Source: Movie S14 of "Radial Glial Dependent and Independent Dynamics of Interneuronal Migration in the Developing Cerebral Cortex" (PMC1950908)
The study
The authors film genetically labelled interneurons in embryonic mouse cortex, in slices and in living embryos, to examine how these cells move within the cerebral wall and whether radial glia affect their movement.

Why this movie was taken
It is a second example of an overview of the whole interneuron population in the cerebral wall. A vibratome slice of embryonic day 16 cortex from a Dlx5/6-cre-IRES-EGFP mouse was imaged soon after cutting, in a live-cell chamber on a confocal microscope. Green is EGFP, expressed only in interneurons generated in the ganglionic eminence; radial glia are not shown. It is a single panel. White arrows at upper right give directions: pia up, ventricular surface (VS) down, ganglionic eminence (GE) left, cortex (CX) right. A text label is printed at lower left. Total time is 11.2 h over 85 frames, about 8 min apart (interval stated for the companion movie). No clock or scale bar is shown.

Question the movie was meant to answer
In which directions, if any, do interneurons move in the different regions of the cerebral wall, and how do individual cells behave over time?

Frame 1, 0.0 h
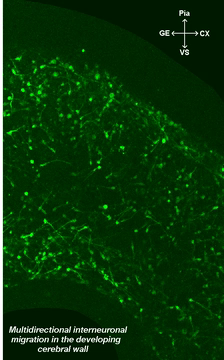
Cortical inhibitory interneurons are born outside the cortex, in the ganglionic eminence, and must crawl a long way into the cerebral wall before they settle. Each extends a leading process, often branched, that samples local cues; the nucleus then jumps forward and the rear retracts. Work in rodents describes tangential streams in the marginal zone, the intermediate zone and the subventricular/ventricular zone [PMC5343589], with cells also turning radially toward the pia or ventricle. Because Dlx5/6-driven EGFP marks only these immigrants, the movie can test whether their headings differ between layers and whether individuals keep, change or reverse course. Radial glia are unlabelled, so their role cannot be read here.

At the start, interneurons already occupy much of the wall. They crowd a superficial zone and a deep band, probably the intermediate/subventricular zone and perhaps the ventricular zone, with fewer between them on the GE side. The deep band ends on a smooth curve facing the ventricle. The blank strip beyond it carries no tissue marker and is probably ventricular space rather than tissue the cells avoid; the blank strip outside the superficial zone is equally unidentified. Many deep cells are elongated, with processes pointing obliquely, tangentially or toward either surface, so the population is not aligned along one GE-to-cortex axis. Some cells look round, perhaps because they are pausing, unhealthy after cutting, or sending processes out of the optical plane. Shape suggests heading, but only later frames can show movement.

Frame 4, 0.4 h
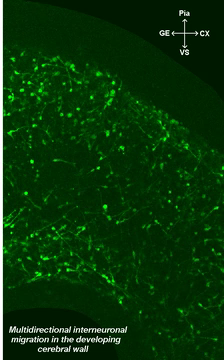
Interneurons are already translocating, and deep-band neighbours are heading different ways. One cell with a long process pointing toward the ventricle and cortex holds its soma almost still at first, then advances along that process, mostly in a single step. This fits saltatory migration, in which the leading process is laid down first and actomyosin contraction behind the nucleus, with microtubules and dynein pulling in front, probably drives the soma forward; none of these motors is visible here. Close by, another soma appears to slide the opposite way, toward the GE and ventricle. Between the two dense bands, a cell with a long tangential process moves steadily cortexward, then slows.

Opposing headings a few cell lengths apart argue against slice drift and suggest that each cell reads its own local cues. Several round, bright cells stay put, so they are pausing or damaged. In the crowded superficial zone, individual cells cannot yet be followed confidently.

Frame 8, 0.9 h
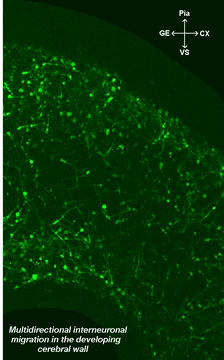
Interneurons at the upper edge of the deep band now leave it obliquely, toward pia and cortex, so that border is crossed rather than simply followed. One had already laid a long, forked leading process across this route. Its soma barely moves at first, stretches along the process by 0.8 h, then advances most clearly in the last step, stopping just short of the fork. A fork probably lets the cell sample two routes before keeping one; which branch wins is not yet visible. Near the GE side, one of several parallel cells also jumps pia-ward between 0.7 and 0.8 h.

Between the bands, another cell follows its process toward the GE and ventricle, mostly in one step, then slows as that process becomes hard to see. The tangential cell that slowed earlier advances a little more, while its leading process bends toward the ventricle, perhaps preparing a turn. The round, bright cells remain in place, with neighbours still moving around them, so their arrest is not a slice-wide failure.

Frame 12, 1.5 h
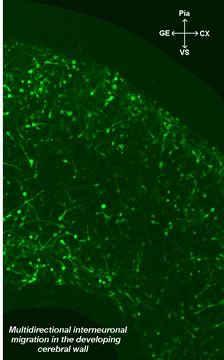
Interneurons are alternating between extending processes and moving their somata, and the two phases now separate clearly in several deep cells. One cell keeps its process pointed toward the ventricle and cortex with little advance of the tip. Its soma rounds up at the rear of that process by 1.2 h, jumps along it by 1.3 h, then nearly stops. Holding the tip while the nucleus catches up fits a process that is already anchored, with rear contraction probably supplying the push.

The forked cell steps forward by 1.1 h and then stalls, while its main branch lengthens and curves cortexward. The other branch stays thin, so the choice is leaning one way but is not settled. At the GE edge, another process grows toward pia and cortex, fast until 1.1 h and then slower, with a side branch becoming clearer by 1.5 h.

A nearby round soma that had been still also jumps, by 1.3 h, toward the GE and ventricle, along what looks like a long, arched process. Roundness can therefore mark a pause rather than damage, and not all deep cells head away from their origin.

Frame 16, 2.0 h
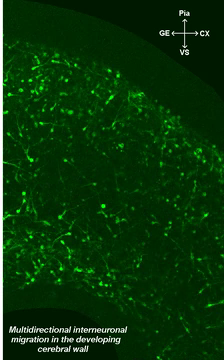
Deep interneurons are now withdrawing processes as well as extending them, so headings can be revised. At the GE edge, the process that had grown toward pia and cortex shortens, and its outer part is gone by 1.9 h. A more tangential process from about the same place lengthens cortexward, probably a branch swap in which one branch is dismantled while another is stabilized. The forked cell's soma stays still while its main branch fades or shortens after 1.7 h, which weakens my earlier reading that its choice was settling; the branch may also have left the optical plane.

The cell with the arched process makes a second jump by 1.7 h, again toward the GE, then stops, so its return heading lasts through a pause. Another deep cell moves the same way along its process, slowly until 1.7 h and then faster. The neighbour pointing toward ventricle and cortex stays paused, and nearby round cells hold position, excluding slice drift.

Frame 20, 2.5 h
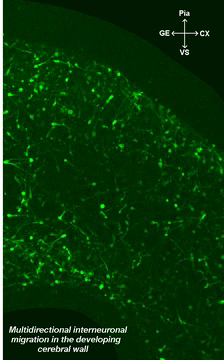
Interneurons keep moving both ways along the tangential axis even within the deep region. At its GE edge, a soma enters cortexward in one step by 2.1 h behind a horizontal process, then stops with the process still extended. A near neighbour slides slowly toward the GE along its own process. Higher up, another process reaches in from the GE side first and its soma follows by 2.5 h, as expected if the process leads and the nucleus is pulled after it.

The cell with the arched process advances slightly toward the GE and ventricle while the process straightens, perhaps from tension along it. In one deep cell, a rounded soma sits on a beaded process until 2.3 h; the soma is then lost from view and separate beads remain. This could be degeneration, retraction or loss of focus.

In the lower superficial zone, one cell can now be followed cortexward, so tangential movement is not confined to the deep band.

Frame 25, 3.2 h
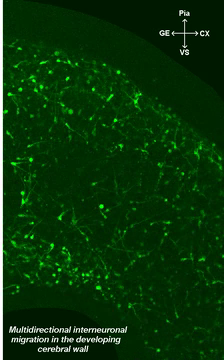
Deep interneurons keep advancing along processes they have already laid down, and opposite headings persist. The cell returning toward the GE and ventricle, probably the one followed earlier, holds still until 2.7 h, jumps by 2.8 h, then creeps on as its soma rounds. Its heading has survived several pauses, so this return is sustained rather than a brief recoil. At the GE edge, one soma glides cortexward and gradually slows. Another, nearer the pia, creeps the same way, then makes its largest step after 3.1 h. Continuous creep and jumps thus coexist, perhaps reflecting differently timed rear contraction.

The forked cell stays parked. Beside it, from 2.9 h, a tapered swelling with a pia-directed process appears on a neighbouring oblique process; this may be a new branch or another cell entering the optical plane. The separate beads seen earlier persist in place, making degeneration more likely than simple retraction, though this remains unproven.

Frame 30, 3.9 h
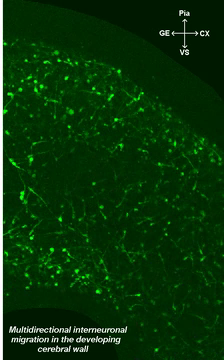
Interneurons on the GE side of the sparse middle region now descend toward ventricle and cortex, entering it opposite to the earlier pia-ward escapes. One shows its leading process first, as a thin line at 3.3 h. By 3.6 h a thicker soma occupies the rear end and then creeps along it in small steps, again process first and soma second. Just pia-ward, a cell with a horizontal process acquires an obliquely descending one as the first is lost, probably by reorienting, though a second cell entering focus could look similar. Nearby, a soma moves pia-ward until it abuts a stationary round cell.

Elsewhere, processes retreat without much soma movement. The parked forked cell shortens its pia-directed process, and a cell in the deep band rounds up as its ventricle-directed process fades, so both probably lose one heading before choosing another. A long-stationary round cell dims after 3.7 h, either leaving focus or failing. The beaded deep cell shows a continuous process again by 3.5 h and a round soma at its rear by 3.6 h, so its beading was probably a focal or reversible change and not terminal breakdown. A separate cluster of beads near the ventricular border could still be local degeneration.

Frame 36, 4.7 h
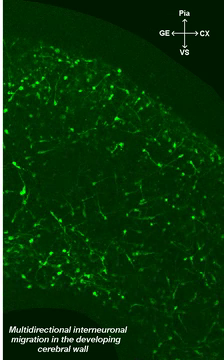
Interneurons keep re-choosing direction in the deep wall while a few hold one heading for hours. The descending cell in the sparse middle region continues toward ventricle and cortex, advancing steadily until 4.4 h, pausing, then stepping again by 4.7 h. It closes on the once-forked cell, which has been parked since about 1.5 h, and a process now extends beyond that cell. Probably the traveller is reaching past its parked neighbour; less likely, the round body is its own soma and I am seeing a rear process retract.

In the deep band, two neighbouring somata stay parked while their processes diverge in fate. One thickens its process toward GE and ventricle and adds a thin arched branch; the other, the cell that had been beaded, keeps a prominent cortexward process until 4.3 h, then shortens it. Exploration thus need not pull the nucleus along. Beads beside the first cell also give way to a continuous process, so beading here is not in itself a sign of degeneration.

Below the superficial zone, another cell appears by 4.3 h and creeps toward GE and ventricle, so return headings occur there too.

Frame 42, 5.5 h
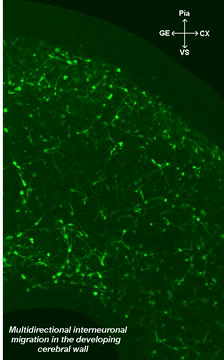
Deep interneurons can apparently travel past a parked neighbour and carry on. The cell that has been descending through the middle region shortens behind its front as it closes on the parked round cell by 4.9 h, and the two overlap at 5.1 h. By 5.2 h an elongated body emerges on the far side, along the process already lying there, and continues toward ventricle and cortex to 5.5 h, while a round soma remains within a cell radius of the parked position. The heading is nearly the same before and after, so passing is more likely than the parked cell leaving or a single cell reversing its polarity, though during the overlap identities could be exchanged. A stationary cell therefore need not block the route. Just below, another round soma shows a pia-directed process by 5.2 h while barely moving.

Near the GE edge, a different body that had touched a stationary round cell separates from it by 4.9 h and slips slightly back pia-ward.

In the lower superficial zone, a pia- and cortex-directed process becomes prominent on a nearly still soma, so exploration precedes movement there too.

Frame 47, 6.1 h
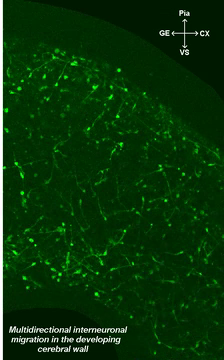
Interneurons now cash in processes laid earlier, with the soma following and some cells moving toward pia. In the lower superficial zone, the pia- and cortex-directed process that had grown from a nearly still soma now pulls it along. The soma advances by 5.7 h, then creeps, so that exploration did predict its heading.

In the sparse middle region, a thin arched process was already present at 5.5 h. By 5.9 h a body beside the stationary round cell appears to have jumped onto it, then glides slowly toward pia and cortex. Nearby, a hooked cell gives way after 5.9 h to a slender body with a lengthening ventricle-directed process, probably a reorientation, though a second cell entering focus is possible.

Deeper, one soma stays put while its pia-directed process lengthens, mostly by 5.6 h. Another body on a radial process waits until 5.9 h, then slides toward the ventricle, leaving a small bead behind. Radial movement in both directions thus coexists.

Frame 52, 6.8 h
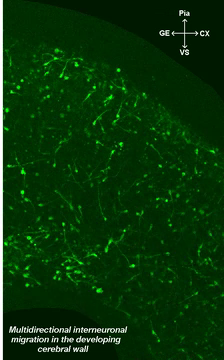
Deep interneurons are again returning toward the GE as well as climbing toward pia, with process and soma usually moving in sequence. In the deep band, a soma at the cortical end of a long oblique process waits until 6.4 h. It then slides along that process toward pia and GE in successive steps to 6.8 h. Just pia-ward, another soma probably drifts toward the GE along its tangential process, though it dims as it goes.

In the sparse middle region, a soma follows its pia-directed process steadily until 6.7 h, then slows, so nuclear advance here is a glide rather than one jump. It is probably driven by the same pull and rear contraction, released more continuously.

Other cells mainly revise their processes. One in the deep wall stays nearly still as a pia-and-GE-directed process becomes clear by 6.7 h, crossing a neighbour whose soma shifts toward pia and cortex. Nearer the ventricle, a cell loses its long cortexward process by 6.3 h and keeps a pia-directed one, fitting branch selection, although loss of focus is possible.

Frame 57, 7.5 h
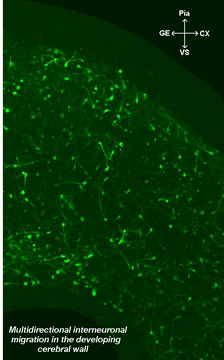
Interneurons at several depths are changing direction, with process changes usually preceding soma movement. In the lower superficial zone, a cell with a pia- and cortex-directed process briefly shows two arms at 7.2 h. By 7.3 h the arm toward pia and GE carries a soma that climbs along it, while a separate body stays where the other arm was; this may be branch selection with a shed arm, or two overlapping cells parting. In the sparse middle region, a process lengthens toward the GE by 7.3 h, and its soma then shifts slightly the same way. Nearby, another cell sends a long process toward ventricle and cortex.

At the upper edge of the deep band, a thick body rounds into a hooked cell by 7.2 h, then advances along its cortexward process, leaving a small body behind; this could be a shed rear or a second cell. At the ventricular edge of the deep band, a bright soma creeps toward the GE along the smooth border. Parked neighbours hold position, so these opposing moves are not drift.

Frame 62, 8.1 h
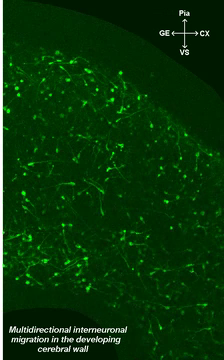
Interneurons in the middle wall are now sliding in opposite tangential directions along processes they had already laid, while some climb. The cell whose GE-directed process lengthened earlier draws its soma after it, in small steps to 7.7 h, then a pause and a larger step by 8.1 h. Nearer the pia at the GE edge, a bright soma glides the other way, cortexward, along a long straight process, so neither tangential heading owns this depth. Cortexward of the first cell, one with a long pia-directed process keeps its rounded soma still until 7.9 h; the soma then elongates and climbs, so anchorage and traction probably precede release of the rear. Another body with a similar pia- and GE-directed process becomes prominent beside it from 7.9 h.

Two somata move until they reach stationary round cells: one descends toward the ventricle by 8.0 h, while another turns tangentially at 7.7 h and slides toward the GE. Contact may halt them, or they may be passing at another depth.

At the ventricular edge, the creeping bright soma veers slightly toward pia while still heading toward the GE, so it follows the curved border.

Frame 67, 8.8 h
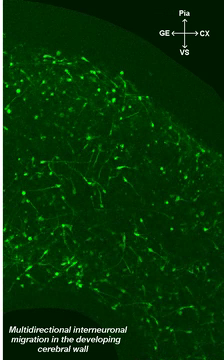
Interneurons in the middle wall are separating along opposite headings: some climb back toward pia and GE while others descend or slide tangentially. One soma follows its process toward pia and GE until 8.5 h, then almost stops as that process lengthens well ahead, so reach is renewed before the nucleus is pulled again. A nearby cell climbs pia-ward until 8.4 h and stalls. The cell that had been sliding toward the GE extends its process much further by 8.5 h, with its soma creeping after it, while the cortexward glider nearer the pia continues along its straight process, slowing briefly after 8.5 h.

Cortexward of these, an overlapping pair resolves by 8.5 h: one body descends toward ventricle and cortex behind a leading process, while the other stays tangential.

At the deep band's upper edge, a round soma holds still until 8.7 h, then elongates and jumps ventricle-ward along a waiting process. The process looks forked, though one limb may be a neighbour's. Deeper, two cells slide toward GE and ventricle, fastest after 8.7 h; one points its process to the ventricular border.

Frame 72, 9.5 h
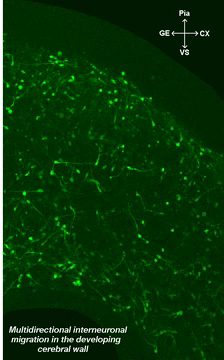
Interneurons in the middle wall are sorting onto paths they had already built, and neighbours at similar depths slide in opposite tangential directions. One cell glides continuously cortexward along a straight tangential process. Slightly deeper, another moves toward the GE, fastest before 8.9 h and then slowing, while its process reaches beyond the stationary round cell. That body therefore does not block process growth, though the two may lie at different depths.

The descending cell continues toward ventricle and cortex until 9.2 h, then nearly stops while its process extends ahead and bends more cortexward. It thus renews its reach during the pause and probably prepares a turn. The tangential cell beside it advances cortexward behind a lengthening process.

Two others climb: one waits until 8.9 h and then follows its pia-directed process in steps, while another steps toward pia and GE. Deeper, a soma stays almost still as a long pia-directed process becomes clear from 9.2 h; growth or return to focus could explain this.

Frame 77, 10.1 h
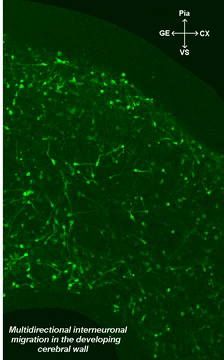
Interneurons in the middle wall are splitting between climbers and descenders, and several extend a process well before the soma follows. One cell on the GE side shows a pia-directed process by 9.9 h, and its soma then climbs along it. Cortexward, another climbs toward pia and GE in steps, shortening the process it had laid ahead. Close to the first climber, a long ventricle-directed process becomes clear from 9.9 h while its body barely advances. Below that, a soma creeps ventricle-ward, then steps by 10.1 h.

Tangentially, the cell heading toward the GE draws its soma along until it abuts the stationary round cell, having already sent its process beyond it. In the opposite direction, the cortexward glider keeps up a nearly continuous advance along its straight process, closing on a soma that stays still while lengthening its own process toward pia and cortex. Two cells a short radial distance apart thus hold opposite tangential headings for hours.

At the deep band's upper edge, a soma drops by 9.7 h and pauses, then shows a long process toward GE and ventricle, probably renewing its reach before the next pull.

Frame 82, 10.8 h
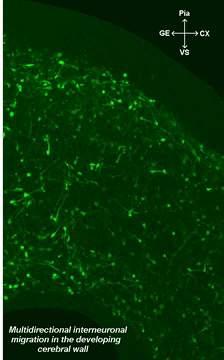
Interneurons in the middle wall are now following long processes cortexward, toward pia or back toward the GE, while others only extend. One soma slides cortexward along its tangential process, with its largest step by 10.5 h, then slows. Further pia-ward, another waits until 10.4 h and slides the same way, closing on a stationary round cell. The long-range cortexward glider also keeps going, and by 10.8 h lies close beside the stationary soma it was approaching. The cell heading toward the GE moves past the round cell it had touched, emerging on the GE side by 10.5 h, so that contact was not a stop; the two may lie at slightly different depths. At the GE edge, a body enters cortexward after 10.5 h behind its process. The first climber continues pia-ward, shortening the process ahead of it, and a deeper soma climbs toward pia and GE.

Elsewhere, exploration outruns movement. Two nearly still somata show very long processes by 10.5 h, one toward pia and cortex, the other toward pia and GE, though return to focus could contribute. Such opposite choices suggest that position alone does not set heading; local cues and each cell's internal polarity probably do.

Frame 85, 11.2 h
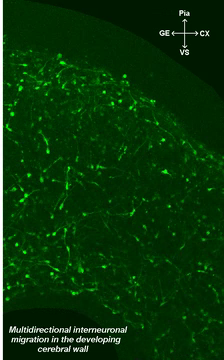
Interneurons end the movie as they began, with close neighbours taking opposite headings. In the middle wall, two cells extend parallel pia-directed processes, but only one soma climbs, steadily from 10.8 h; its partner stays put. A shared route therefore does not make neighbours move together, so release of the rear is probably timed within each cell. Just below, another soma descends along its ventricle-directed process, fastest after 11.1 h. Deeper still, a thickened soma appears on an oblique process by 11.1 h, heading toward ventricle and cortex.

Exploration continues without movement elsewhere. One parked soma keeps its long cortexward process. Further cortexward, a cell loses its process toward pia and GE and shows one toward pia and cortex by 11.1 h, then one toward the GE, probably reorienting. At the ventricular edge, a cell shows a tangential process along the border by 11.2 h, so interneurons still occupy the wall up to that edge.

Over 11.2 h, the cells climb, descend, move both ways tangentially, pause and sometimes redirect their processes, while a few hold one heading for hours. Which local cues set these choices, including any from unlabelled radial glia, remains untested here.

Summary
Cortical interneurons, born in the ganglionic eminence, move through the cerebral wall in two linked but separable steps: a leading process explores, then the soma follows. In other work, actomyosin contraction behind the nucleus, with limited microtubule pulling, drives the second step [PMC4396449]; neither is visible here. From 0.4 h, neighbouring deep cells advanced in opposite directions. By 0.9 h some left the deep band obliquely toward pia and cortex, and from 3.3 h others descended through the sparse middle region; one of these apparently passed a parked cell and went on (4.8–5.5 h). Somata jumped after pauses (1.3 h) or glided more continuously (6.1–6.8 h). Processes were also withdrawn or apparently replaced (1.5–2.0 h). Later, middle-wall cells climbed, descended and moved both ways tangentially (7.5–11.2 h), two of them gliding in opposite directions for over three hours. Some round cells stayed parked while neighbours passed, which argues against drift; others resumed moving, so roundness alone did not mean damage, and one beaded cell regained a smooth process (3.5 h). Cells entering or leaving focus make several reorientations uncertain. The population remained dispersed, from the superficial zone down to the smooth border facing the ventricle.

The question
Partly answered. Interneurons move in many directions, with no single GE-to-cortex heading. Opposing tangential movement in the deep band shows at 0.4 and 2.1–2.5 h; radial or oblique movement both ways shows at 0.9, 3.3–3.9 and 5.7–6.1 h; middle-wall cells diverge at 7.5–11.2 h. In the lower superficial zone, cells moved cortexward (2.5 h), toward GE and ventricle (4.3–4.7 h) and toward pia and cortex (5.7–6.1 h). Individually, cells pause, jump, glide, hold a heading or re-choose it. Regional preferences remain unresolved: the crowded superficial zone allowed few tracks, layers are unmarked and no directions were counted. Radial glial influence cannot be judged.

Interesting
1. Process growth and soma advance can uncouple. At 10.8–11.2 h, two cells extended parallel pia-directed processes but only one climbed, perhaps because rear contraction is timed within each cell. The observation is fairly secure, the cause speculative. Imaging centrosome and myosin reporters, with local myosin inhibition, would test it.

2. Some cells head back toward their origin and persist. One, probably the same cell throughout, moved toward the GE and ventricle in bouts from 1.3 to 3.2 h. A middle-wall cell then slid toward the GE almost without a break from 7.5 to 11.2 h, while a cell nearer the pia glided cortexward over nearly the same time. This may be local searching or changed responsiveness to guidance cues. Confidence in the paths is high for the later pair, moderate for the first; sparse photoconversion and three-dimensional tracking in living embryos would show whether return is common and lasting.

3. Stationary interneurons need not block moving ones. A descending cell reached a parked cell and apparently emerged beyond it (4.8–5.5 h), and the GE-ward cell passed a round cell it had touched (10.1–10.5 h). They may share a track or simply pass at different depths. The passages are fairly secure, although identities could be exchanged during the first overlap; finer depth stacks and two-colour labelling of neighbours would settle it.

